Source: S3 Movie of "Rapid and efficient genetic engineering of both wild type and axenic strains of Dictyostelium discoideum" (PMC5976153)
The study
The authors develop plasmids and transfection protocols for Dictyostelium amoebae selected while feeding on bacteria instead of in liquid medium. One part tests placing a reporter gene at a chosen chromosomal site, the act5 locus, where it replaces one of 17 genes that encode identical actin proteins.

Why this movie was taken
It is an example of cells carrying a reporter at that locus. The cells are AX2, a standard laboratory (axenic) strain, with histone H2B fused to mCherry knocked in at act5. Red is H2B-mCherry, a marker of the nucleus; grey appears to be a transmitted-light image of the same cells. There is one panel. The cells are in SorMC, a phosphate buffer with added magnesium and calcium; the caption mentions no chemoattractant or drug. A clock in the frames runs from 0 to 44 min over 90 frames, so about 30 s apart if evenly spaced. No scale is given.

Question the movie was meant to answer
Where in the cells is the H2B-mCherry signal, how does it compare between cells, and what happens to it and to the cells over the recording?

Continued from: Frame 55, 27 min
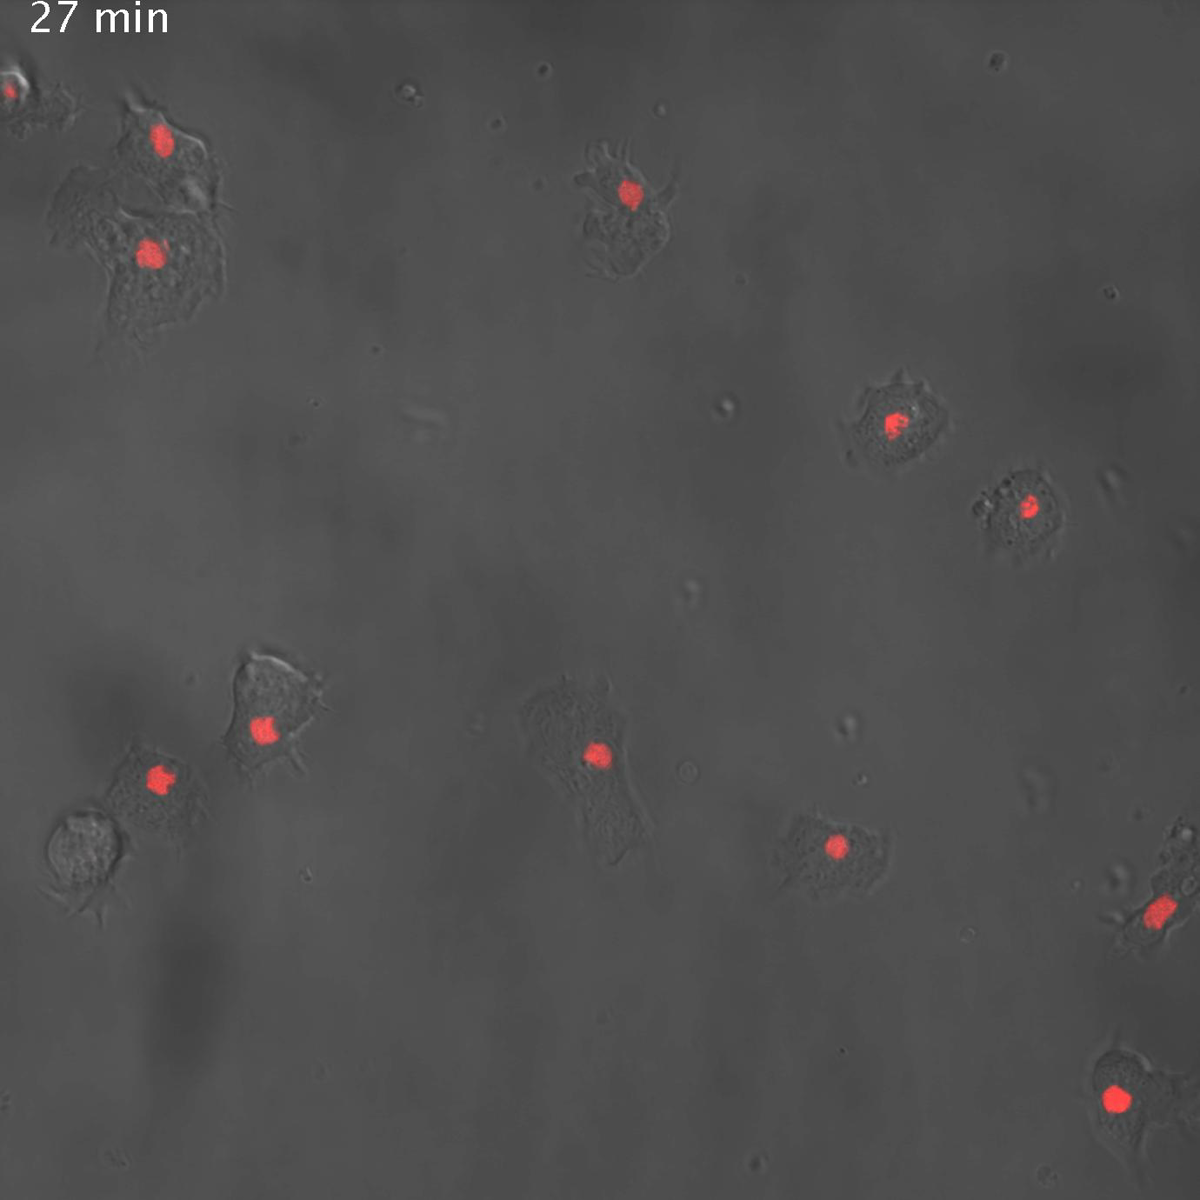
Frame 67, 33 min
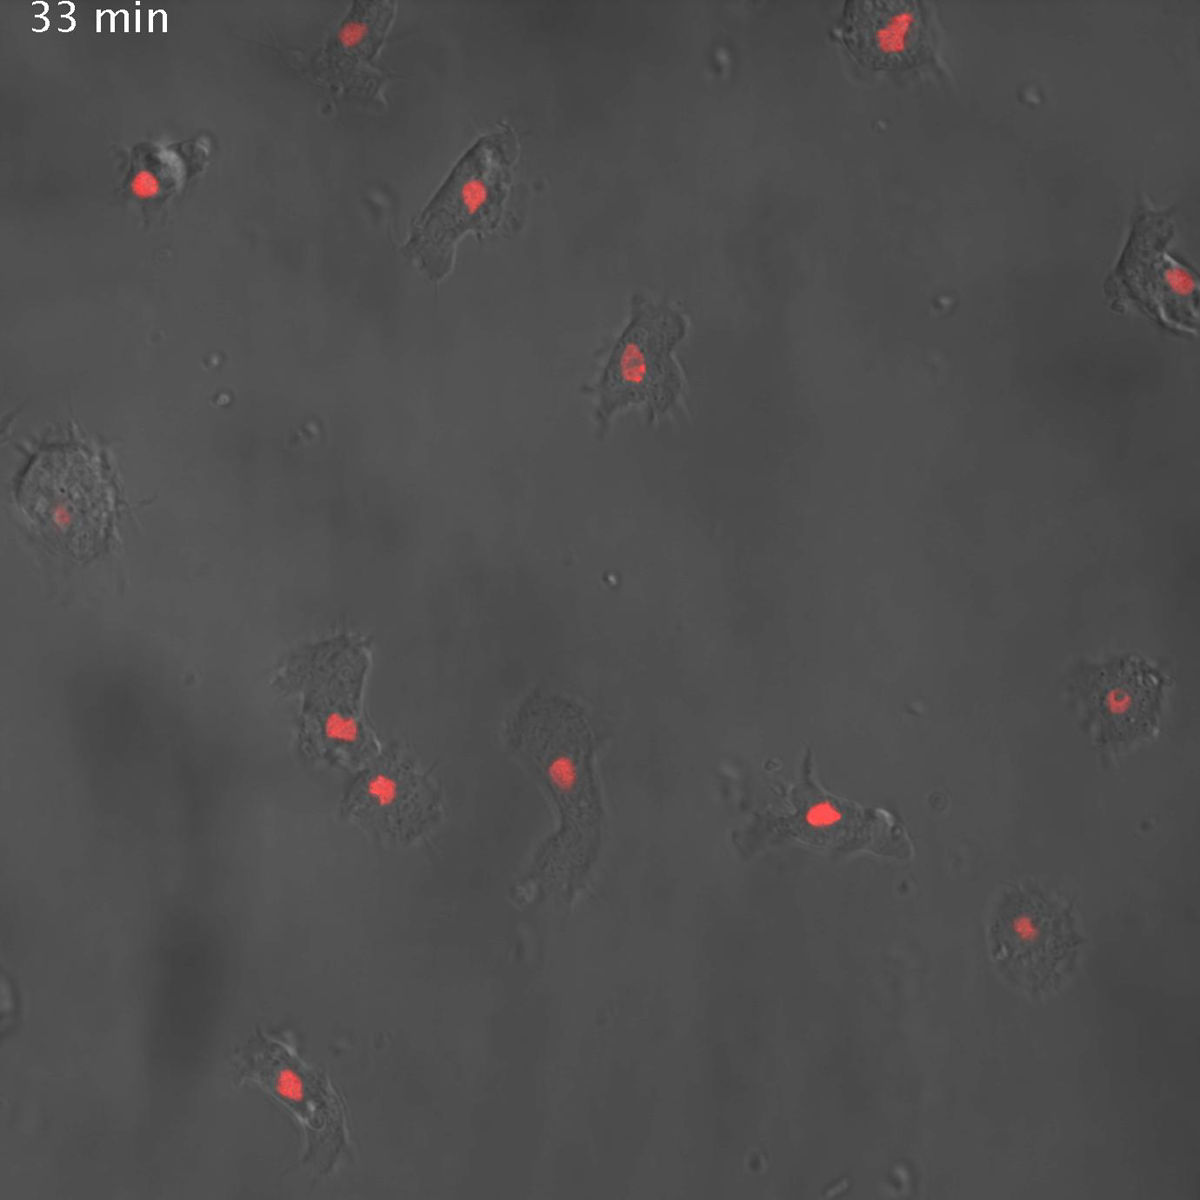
The daughters move independently as interphase cells: each crawls away in its own direction, and their H2B-mCherry patches change from small, bright bodies into broader rings or mottled ovals with dark gaps. Nuclear area grows by roughly a fifth in one and a third in the other while each nucleus's total signal hardly changes, so the paling is the same histone spread more widely. This fits chromatin decondensing and nucleoli re-forming, though flattening of the nuclei could add to it. The round lower-left cell was not in mitosis: at 28 min it shows one nucleus, before moving out at the left edge, so focus explains its earlier loss of signal.

Its former neighbours illustrate weak adhesion. One forks while touching the other, leaves up and right, then reverses and returns by 32 min, probably by repolarising its actin front, while the other creeps steadily right. A lower-right cell crawls about five body lengths left in five minutes, brushing a slower cell that another later overlaps and passes. Each of that pair keeps its own nucleus. These opposed paths still form no stream.

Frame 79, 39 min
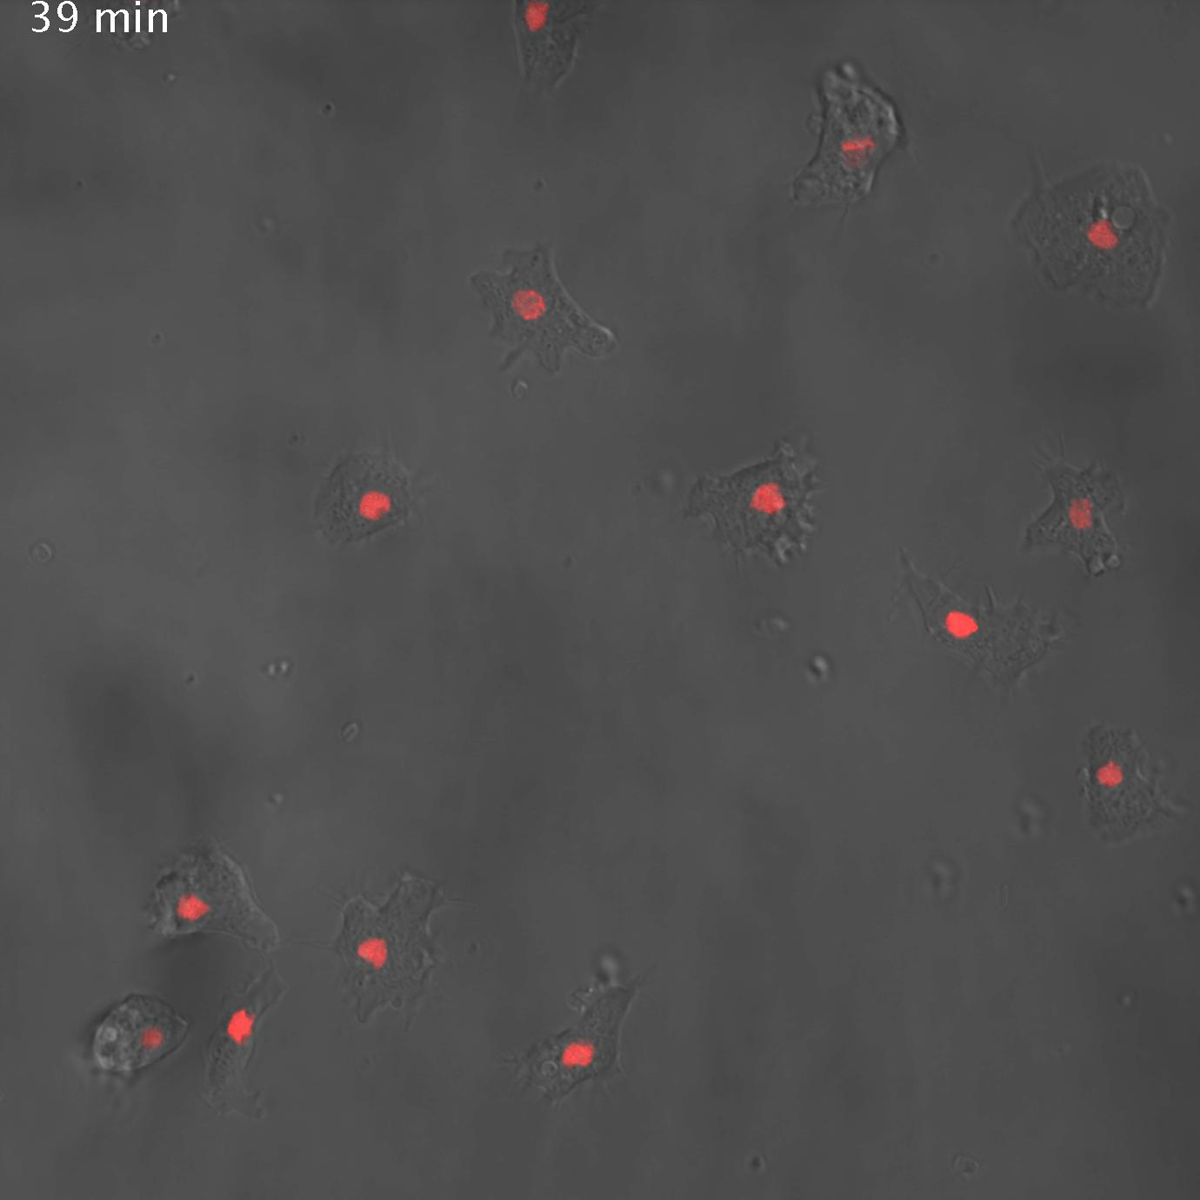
The cells keep repolarising instead of gathering, while one at the upper right becomes a new but uncertain mitosis candidate. After returning from near the top edge, it rounds and loses nearly all H2B-mCherry signal at 37 min; by 39 min it is lobed, with a thin bright bar beside a dimmer patch. A metaphase plate is possible, but a folded or tilted nucleus fits the lobed cell better; separated chromosome sets would decide.

At about 34 min the lower-left pair and an elongated neighbour touch in a row with the brightest cell close by, but it loosens within about two minutes, so it is not a stream. One of the pair crawls up and away, while the other rounds and dims at 36 min, then respreads with one nucleus, favouring focus over division. The elongated cell later retracts a long tail, probably through myosin II, and briefly touches it before separating. One daughter of the earlier division meets another upper cell; they slip past each other and diverge.

The cell with the brightest nucleus stays bright as it turns from a leftward path to crawl up and right, while both daughters stay pale. Real differences in H2B-mCherry content or chromatin compaction probably add to focus. The broad right-hand cell shows a round vacuole, perhaps its contractile vacuole expelling water in dilute buffer, or a macropinosome.

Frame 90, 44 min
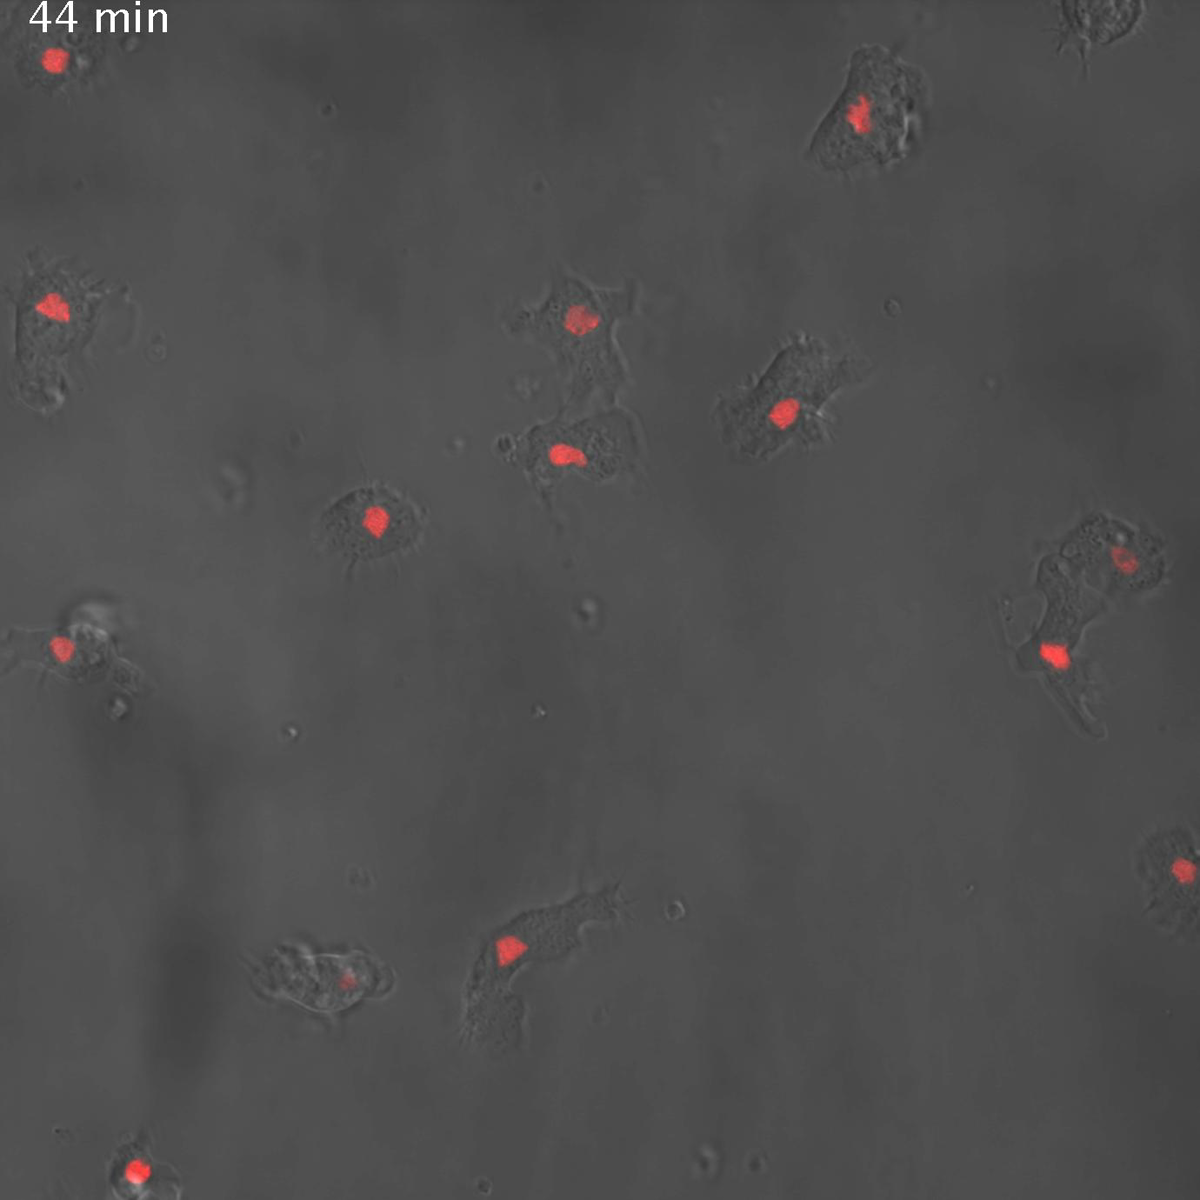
The upper-right mitosis candidate does not divide. Its H2B-mCherry bar disappears as the cell rounds at 40 min, returns faintly, then becomes one irregular nucleus as the cell respreads. The confirmed division parted its chromosomes within about a minute and a half of forming its plate, whereas this nucleus is still single five minutes later, so a folded or tilted nucleus fits better here.

At the right, the brightest cell meets a pale one, which is the fainter daughter of the division at 23.5 min. They touch at 39.5 min, part briefly, then stay in contact from 41 min to the end. Throughout, the daughter's nucleus is about half as bright and holds roughly a third of the total signal. Focus alone is therefore unlikely: mitosis shared the mother's H2B-mCherry between two nuclei, and neither daughter's total has clearly risen in 20 minutes. Dictyostelium normally enters a 30-minute S phase straight after mitosis (PMC3386910), so the daughters may still be replicating, or starvation may limit new histone. By contrast, the round lower cell loses its signal at 41 min and regains it by 42 min, as expected for focus.

Fronts keep repolarising: the spiny central cell loops up, left and back down, a lower-left cell crawls several body lengths up and out at the left edge, and a lower cell crawls up, arcs left and reaches the other daughter. No stream forms. Over 44 minutes the reporter stays nuclear, and the knock-in cells crawl, with one clear division; subtle motility defects would need comparison with parental AX2.

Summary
Dictyostelium cells crawl by polymerising actin at a front and contracting myosin II at the rear (known from other work). These H2B-mCherry knock-in cells crawled throughout the 44 min without act5. One travelled broadside on an almost straight path at 0-7 min, probably with a single wide front. Others had rival lobes, then retracted the losing one (7 and 11-13 min) or reversed. Contacts were brief: three cells packed together at 9-10 min and dispersed by 11 min, a row at about 34 min loosened within two minutes, and no aggregation stream formed, so any starvation response had not reached streaming.

H2B-mCherry stayed on chromatin. Nuclei became bars or spindles where cells narrowed, then compact again, as expected for soft nuclei squeezed by the cell. Signal faded and returned within about a minute, probably through focus.

One cell divided. It rounded and its chromatin became clumped by 19 min, with separate condensed bodies at 21 min, a plate-like bar by 22 min, two sets by 23.5 min, a furrow at 25 min and two cells by 26 min. The daughters together held about as much H2B-mCherry as their mother. Their nuclei then broadened and paled without losing total signal (27-33 min), and both stayed pale to the end.

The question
The movie answers this partly. Location is clear: H2B-mCherry is nuclear from 0 to 44 min and marks condensed chromosomes at 21 min. No cytoplasmic signal is visible, though the display may hide a faint pool. Cells with no visible nucleus usually regained one, as the rounded cells did after 0 and 8 min, so nearly every traceable cell carries the reporter.

Total nuclear signal differs by about twofold among most cells. Division accounts for part of this: the pale nucleus beside the brightest one near 44 min is a daughter of the division at 23.5 min. Broader nuclei are also paler at similar total. Focus and clipping of the brightest nucleus keep these values approximate. No general fading was measurable. Cells crawl and one divides, but without parental AX2 or a plasmid-expressing control under the same conditions, the movie cannot show normal speed, normal growth or more uniform expression, although relatively homogeneous act5 expression is reported elsewhere (PMC7039707).

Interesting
1. Nuclei deform and recover within about a minute (bars at 8 and 11 min). This could mean the nucleus is soft and carries cytoskeletal load. I am fairly sure of the shape change, less of its cause, because tilt could mimic it. Fast three-dimensional imaging with a nuclear-envelope marker, with and without myosin II, would test this.

2. Several cells reversed or changed front after touching a neighbour (9, 13 and 18 min). This could be contact inhibition of locomotion, but the evidence is weak: across the movie, cells with a neighbouring nucleus within about one cell width turned only slightly more than isolated ones (median 49 against 37 degrees), and reversals were similarly common (16 against 13%). Timing turns against actual contacts in more cells, using a front marker such as LimE, would test it.

3. Each daughter's H2B-mCherry total stayed nearly flat for about 20 min after division, although Dictyostelium usually enters a 30-minute S phase straight after mitosis (PMC3386910). The cells may have been too early in S phase, starvation may limit new histone, or the reporter may not track DNA closely. I am fairly sure the pale nuclei reflect sharing at division, less sure why they did not refill. The uneven split between daughters, nearly two to one, could be focus. Summing signal through whole nuclei alongside a DNA stain, in fed and starved cells followed from division for several hours, would separate these.

